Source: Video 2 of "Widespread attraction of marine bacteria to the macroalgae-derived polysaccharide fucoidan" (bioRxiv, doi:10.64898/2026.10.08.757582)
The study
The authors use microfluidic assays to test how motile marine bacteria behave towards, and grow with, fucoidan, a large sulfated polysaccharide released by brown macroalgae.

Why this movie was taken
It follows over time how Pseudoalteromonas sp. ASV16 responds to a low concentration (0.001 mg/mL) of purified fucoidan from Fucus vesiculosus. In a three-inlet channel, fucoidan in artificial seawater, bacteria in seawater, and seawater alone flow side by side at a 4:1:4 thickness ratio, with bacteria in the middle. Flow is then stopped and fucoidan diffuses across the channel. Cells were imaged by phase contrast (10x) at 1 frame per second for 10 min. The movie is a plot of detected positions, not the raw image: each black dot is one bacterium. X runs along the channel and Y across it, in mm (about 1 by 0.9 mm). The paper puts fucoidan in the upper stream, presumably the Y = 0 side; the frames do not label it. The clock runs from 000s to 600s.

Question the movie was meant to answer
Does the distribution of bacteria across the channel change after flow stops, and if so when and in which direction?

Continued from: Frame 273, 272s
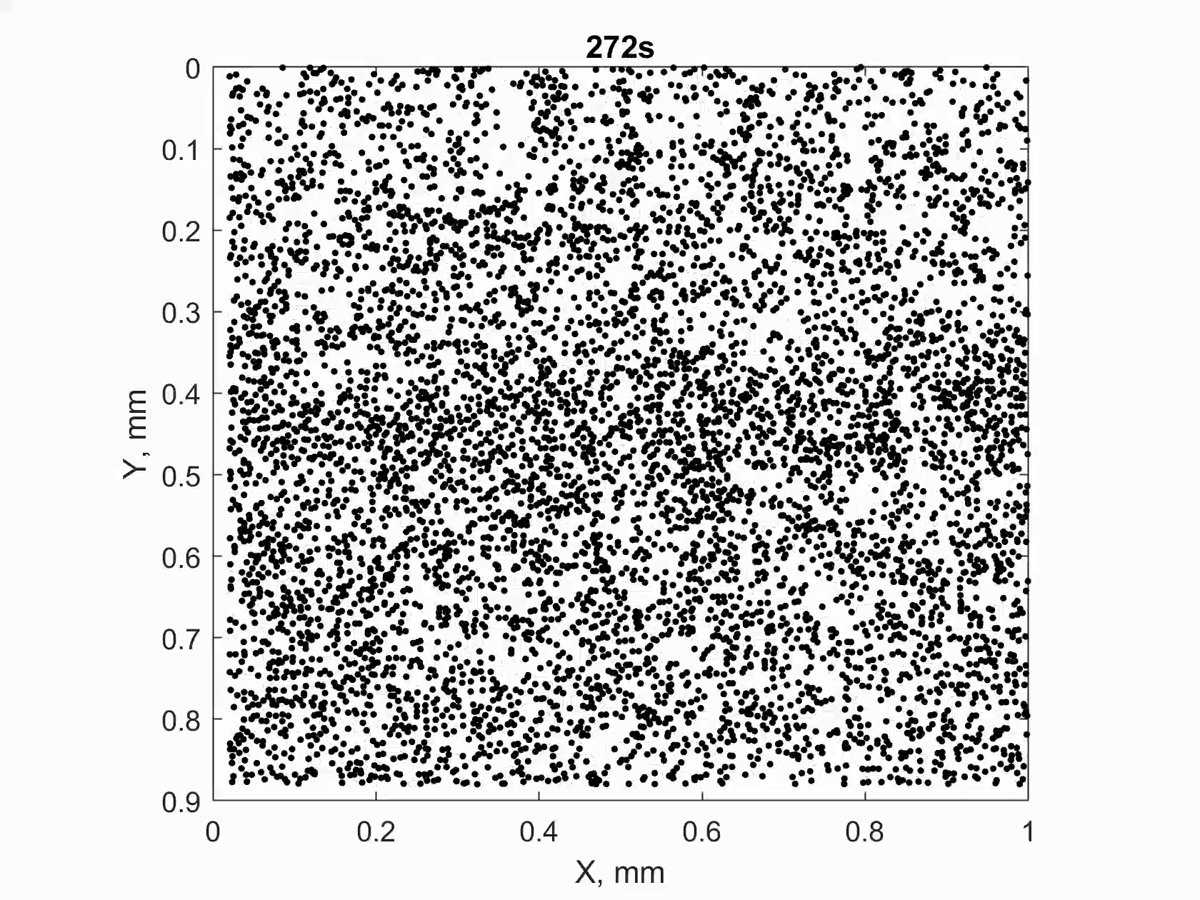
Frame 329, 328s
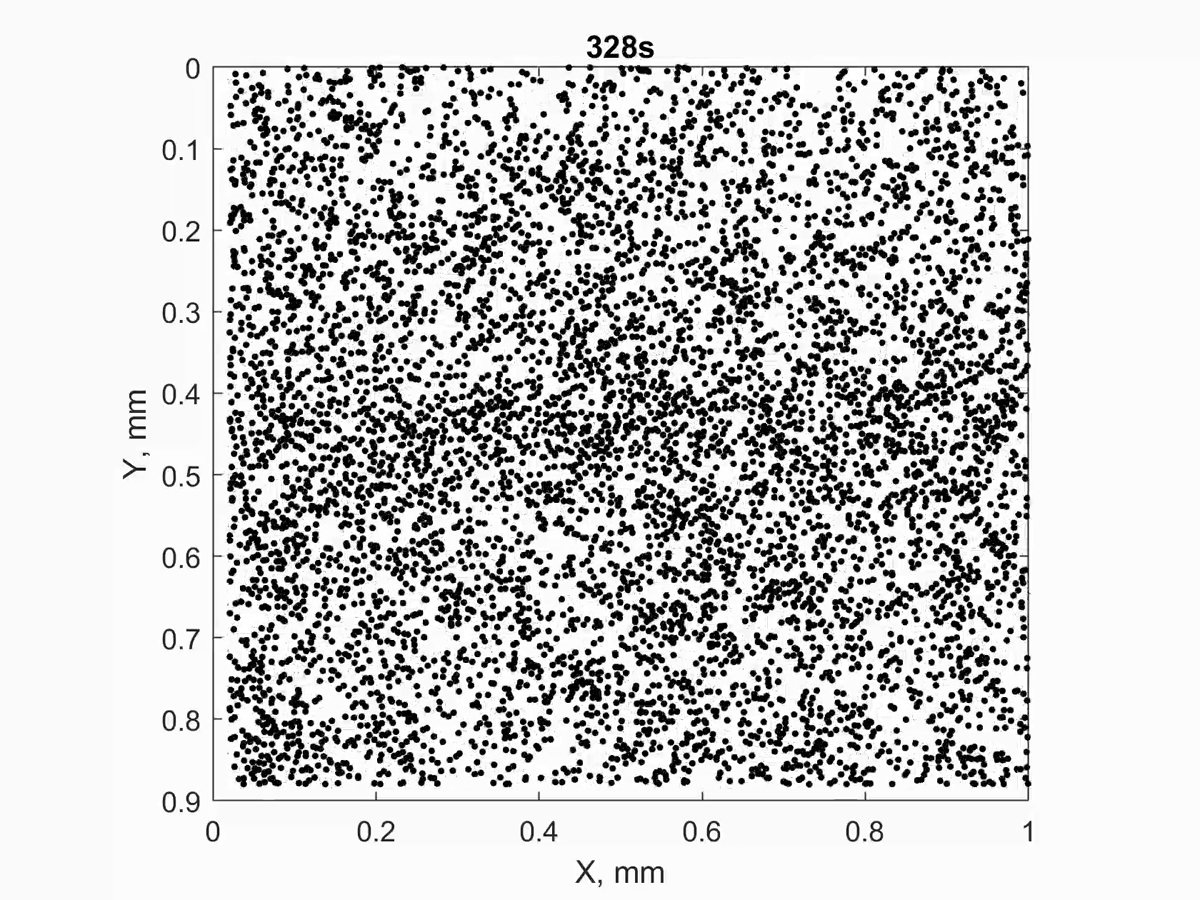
The swimmers are still levelling out across the channel. Over 56 s the presumed fucoidan half's deficit shrinks slightly, to less than a tenth, mainly because the seawater half thins beyond about Y = 0.7 mm; the upper half itself barely gains. The change only slightly exceeds the moment-to-moment variation. Random motility alone would be expected to erase much of the imbalance by now. Attraction should push the upper half past parity, and it has not done so, although weak attraction could still hide in this levelling.

The ridge at Y = 0.4–0.5 mm remains, and it also argues against a fucoidan response. Swimmers gathering in response to the polymer should shift toward its side as the gradient relaxes over what is probably more than 0.1 mm. Instead the ridge stays centred where the bacteria entered, as expected for cells that barely swim. The water just beyond it on the seawater side is slightly fuller, so the cells leaving the far wall are not simply spreading evenly; a few more now lie near mid-channel.

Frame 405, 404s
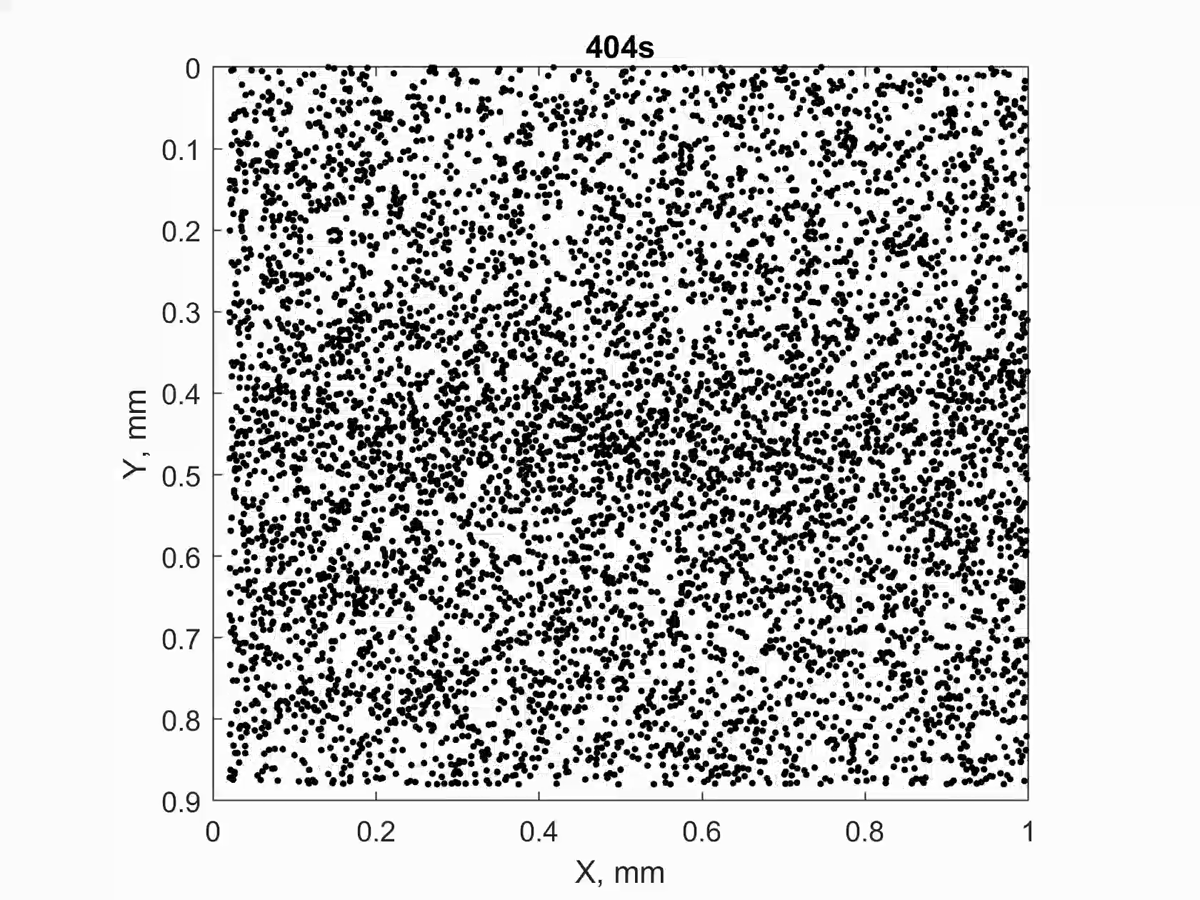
The bacteria show no clear net movement toward or away from the presumed fucoidan side over these 76 s. Clusters and gaps come and go, but the half above the ridge stays about a tenth sparser than the seawater half, with no lasting buildup at either wall. The small evening-out I reported at 328 s does not continue.

This steadiness now carries more weight. Fucoidan has probably spread 0.1–0.2 mm, exposing many more swimmers to its gradient, but the gradient is also getting shallower. A response delayed only by slow diffusion should be emerging by now, so too weak a signal at this dose is one explanation, although a small bias could still hide in the scatter.

The ridge near Y = 0.4–0.5 mm keeps its density and place, but its flanks are slowly filling, by a few percent here on each side and by some 15% since about 190 s. Brownian motion should spread non-motile cells by only some 20 µm in 400 s, too little to fill water up to 0.1 mm away. Slow swimmers leaking out, or cells returning from the walls, must contribute, so the ridge is probably a mixture of non-motile cells and weak swimmers.

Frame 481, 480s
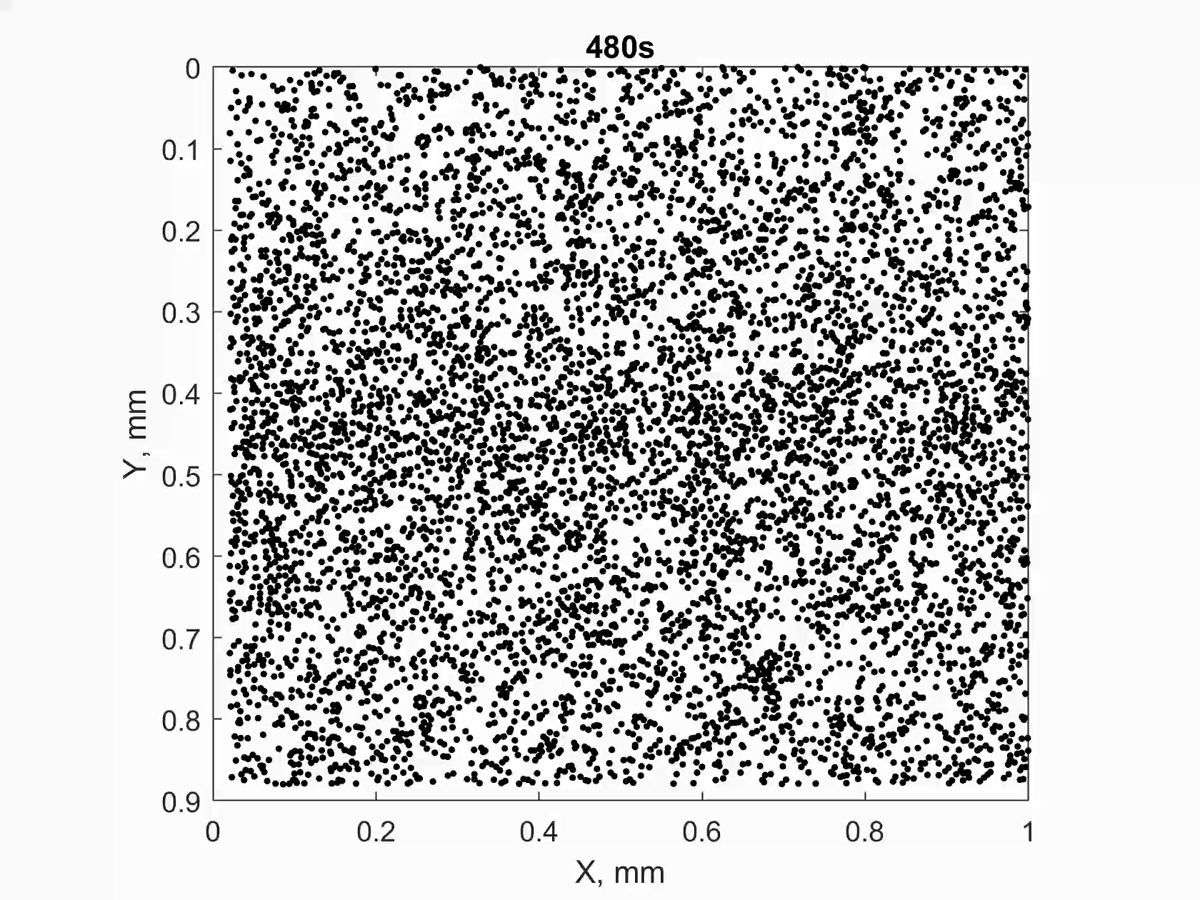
The bacteria still build up no excess on the presumed fucoidan side. Over these 76 s the half above the ridge comes close to matching the plain-seawater half, but never clearly exceeds it. The gain lies mainly between Y = 0.2 and 0.38 mm, beside the ridge, while the Y = 0 edge gains nothing. This is therefore a slow filling of mid-channel more than a movement toward fucoidan, and random motility alone would flatten such a central mound.

The result puts a rough ceiling on any sustained attraction. If swimmers spread at about 300 µm²/s, a steady drift of only 0.5 µm/s across a 0.2 mm gradient should raise their density by some 40% within a few minutes, enough to notice. Any sustained bias is therefore probably weaker than that, a few percent of swimming speed at most.

The ridge looks softer now, partly because its flanks are fuller, yet it was sharp at Y = 0.4–0.5 mm seconds earlier, so this is not clear dispersal of the poorly motile cells. A tight knot of cells near Y = 0.74 mm was not there two seconds before, so it is probably chance crowding of swimmers and does not indicate a response to fucoidan.

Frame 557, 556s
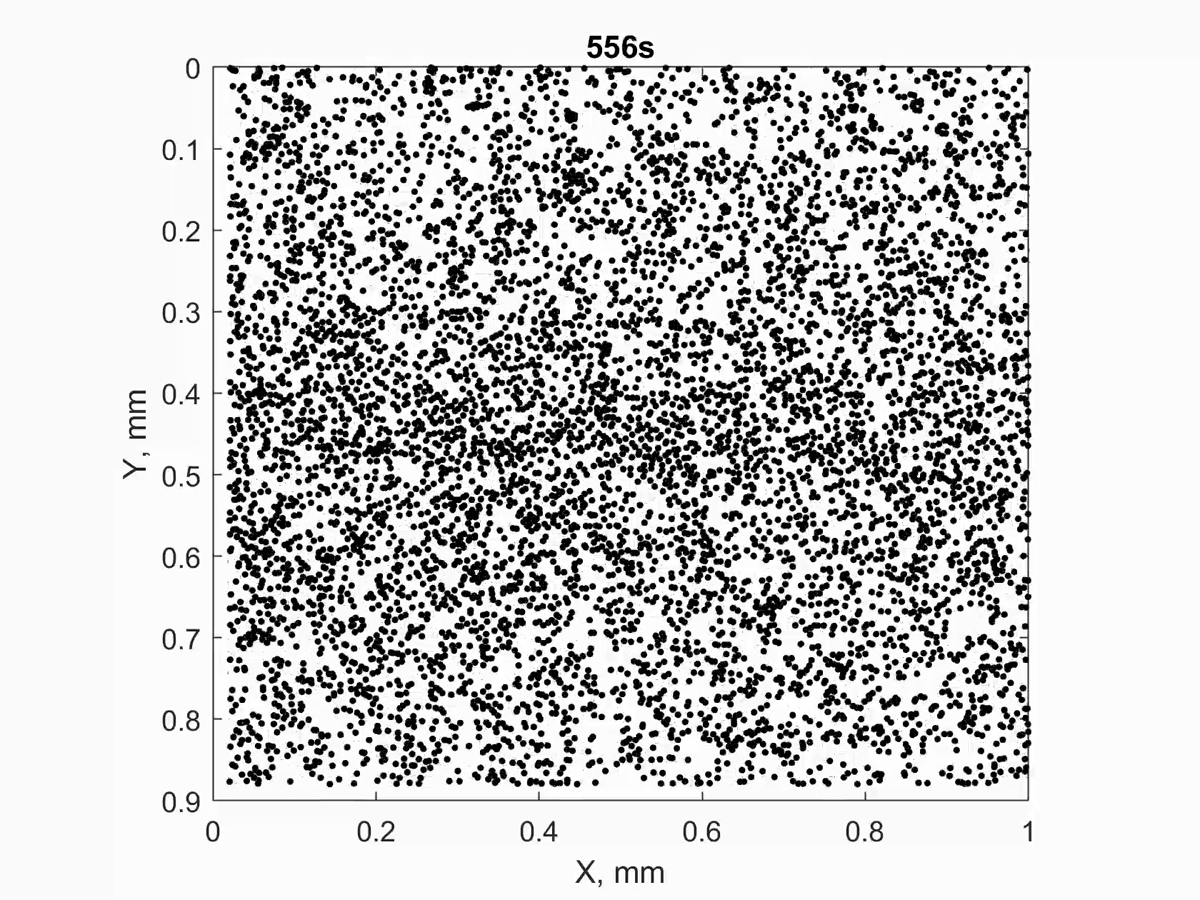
The bacteria stay essentially unbiased, with no net movement toward the presumed fucoidan side over these 76 s. Swimmers keep reshuffling across the channel, and the two flanks of the ridge are now equally full; only farther out, beyond about Y = 0.6 mm, does the seawater side still hold more cells than the matching fucoidan side. Mid-channel continues to fill by a few percent while both walls stay sparse, so the population is drawing in slightly around the entry line. Slow swimmers leaking from the ridge could feed this mound, and the small rise in detected cells suggests that others are coming into focus.

The ridge at Y = 0.4–0.5 mm is clear again, so its softening at 480 s was partly temporary, consistent with poorly motile cells. The knot near Y = 0.74 mm broke up within about two seconds, far too fast for a suspended clump, so it was probably chance crowding or a brief gathering of swimmers.

A polymer this large probably needs well over ten minutes to even out across the channel, so a fucoidan gradient should still exist. The lack of a late response is compatible with weak sensing at 0.001 mg/mL or with cells that sensed it early and adapted, and it says nothing about higher doses.

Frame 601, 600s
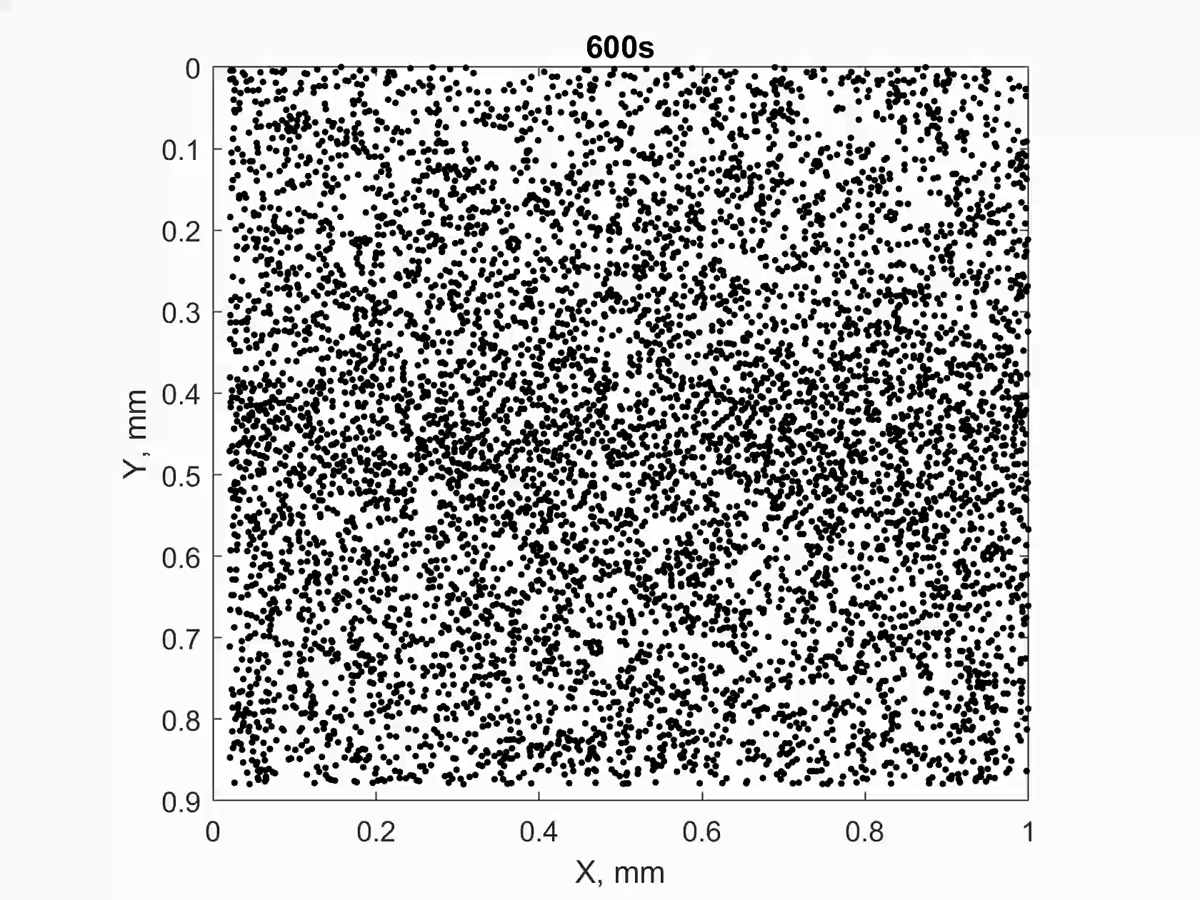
The bacteria end the ten minutes without gathering on the presumed fucoidan side. Over these last 44 s swimmers keep rearranging clusters and gaps within seconds, but the fucoidan edge remains about a tenth sparser than the seawater edge, and the ridge near Y = 0.4–0.5 mm still marks where the cells entered, as expected if many of them barely swim.

Across the movie, the distribution shifts toward seawater from the first seconds, is most lopsided at about one minute, and relaxes until roughly 330 s; afterwards the side-to-side balance changes little while mid-channel slowly fills. Random motility accounts for the relaxation but not for the shift. Flow is an unlikely cause of the shift because the ridge stayed put. Brief avoidance followed by adaptation, or a small solute that soon evened out, would fit better, since slow polymer diffusion alone would favour a later, longer response. The slight remaining deficit is harder to explain, because random motility should have erased most of it; weak avoidance or uneven cell detection are possible.

The absence of a late response does not show weak sensing: without higher doses or a known attractant, these cells might equally sense fucoidan without changing direction, or not sense it at all.

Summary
Motile *Pseudoalteromonas* ASV16 cells spread by swimming, and chemotaxis would bias that spread by changing how often they reorient along a gradient. At 0 s they form a broad central band, already wider than the roughly 0.1 mm inlet stream and leaning slightly toward Y = 0, so swimmers had probably entered both neighbouring streams. Within 6 s the lean has reversed, and cells leave the presumed fucoidan side, first beside mid-channel and later along the Y = 0 edge, while they accumulate in plain seawater. The imbalance is deepest at about one minute, when the upper half holds only about half the density of the lower. It is relaxing by 114 s, recovers to about 80% by 190 s and just over 90% by about 330 s, and then stays there. A slight deficit on the fucoidan side remains at 600 s.

Meanwhile, a ridge persists at about Y = 0.4–0.5 mm, where the cells entered. Many of its cells hold their positions for seconds with no common drift, so it is probably rich in poorly motile cells, while swimmers exchange around it. From about 190 s its flanks slowly fill and both walls stay sparser, making a low central mound. Random motility, at roughly 500–600 µm²/s, explains the evening-out, but neither the initial shift nor the late mound.

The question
The distribution does change: cells shift toward larger Y from the first seconds, most strongly by about 60 s, then even out over the next four to five minutes. The direction in the plot is clear. Taken with fucoidan on the Y = 0 side, this is a transient movement away from it, with no sustained attraction at 0.001 mg/mL.

The early shift is directed, because random spreading could not carry the population past evenness, and the stationary ridge argues against sideways flow. Its cause is less certain. Swimmers already in the fucoidan stream at 0 s need not wait for diffusion, so brief repulsion is possible, but its early relaxation fits lasting repulsion poorly.

The polarity also needs care. In companion recordings from the study, whose conditions I do not know, bacteria shift toward Y = 0 over a similar time. In most of those plots a narrow strip without detections lies along Y = 0; here it lies along the far wall, so this plot's Y axis may be mirrored relative to them. If fucoidan were on the larger-Y side, the same shift would be transient attraction. If the plot was flipped to put fucoidan at Y = 0, the avoidance reading stands.

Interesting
First, the transient shift could be avoidance followed by sensory adaptation, attraction seen in a mirrored plot, or a response to a small solute. I am confident of the shift, not its cause. ASV16 is attracted to laminarin, and more strongly to its larger polymers than to small sugars [PMC10700628], so a rapid response to an algal polysaccharide is plausible. Labelled axes, seawater-only and swapped-inlet controls, dialysed fucoidan, and non-motile or *cheA* mutants would separate these.

Second, the ridge suggests that motility varies among genetically similar cells, with some barely swimming while others disperse. Such variation could balance exploration against staying put, or simply reflect flagella sheared off during handling. I am fairly confident, since its cells stay in place from moment to moment and its core lasts ten minutes. Single-cell tracking with flagellar staining would test it.

Third, the late central mound, with its flanks some 20% fuller at the end than at about 175 s, could come from slow swimmers leaking out of the ridge, cells gathering around their own by-products, or changing detection as cells enter the focal plane. The slight deficit near the Y = 0 edge could share the last cause or reflect weak avoidance. My confidence is low. Density profiles averaged over replicates, with non-motile cells as a detection control, would show which effects are real.

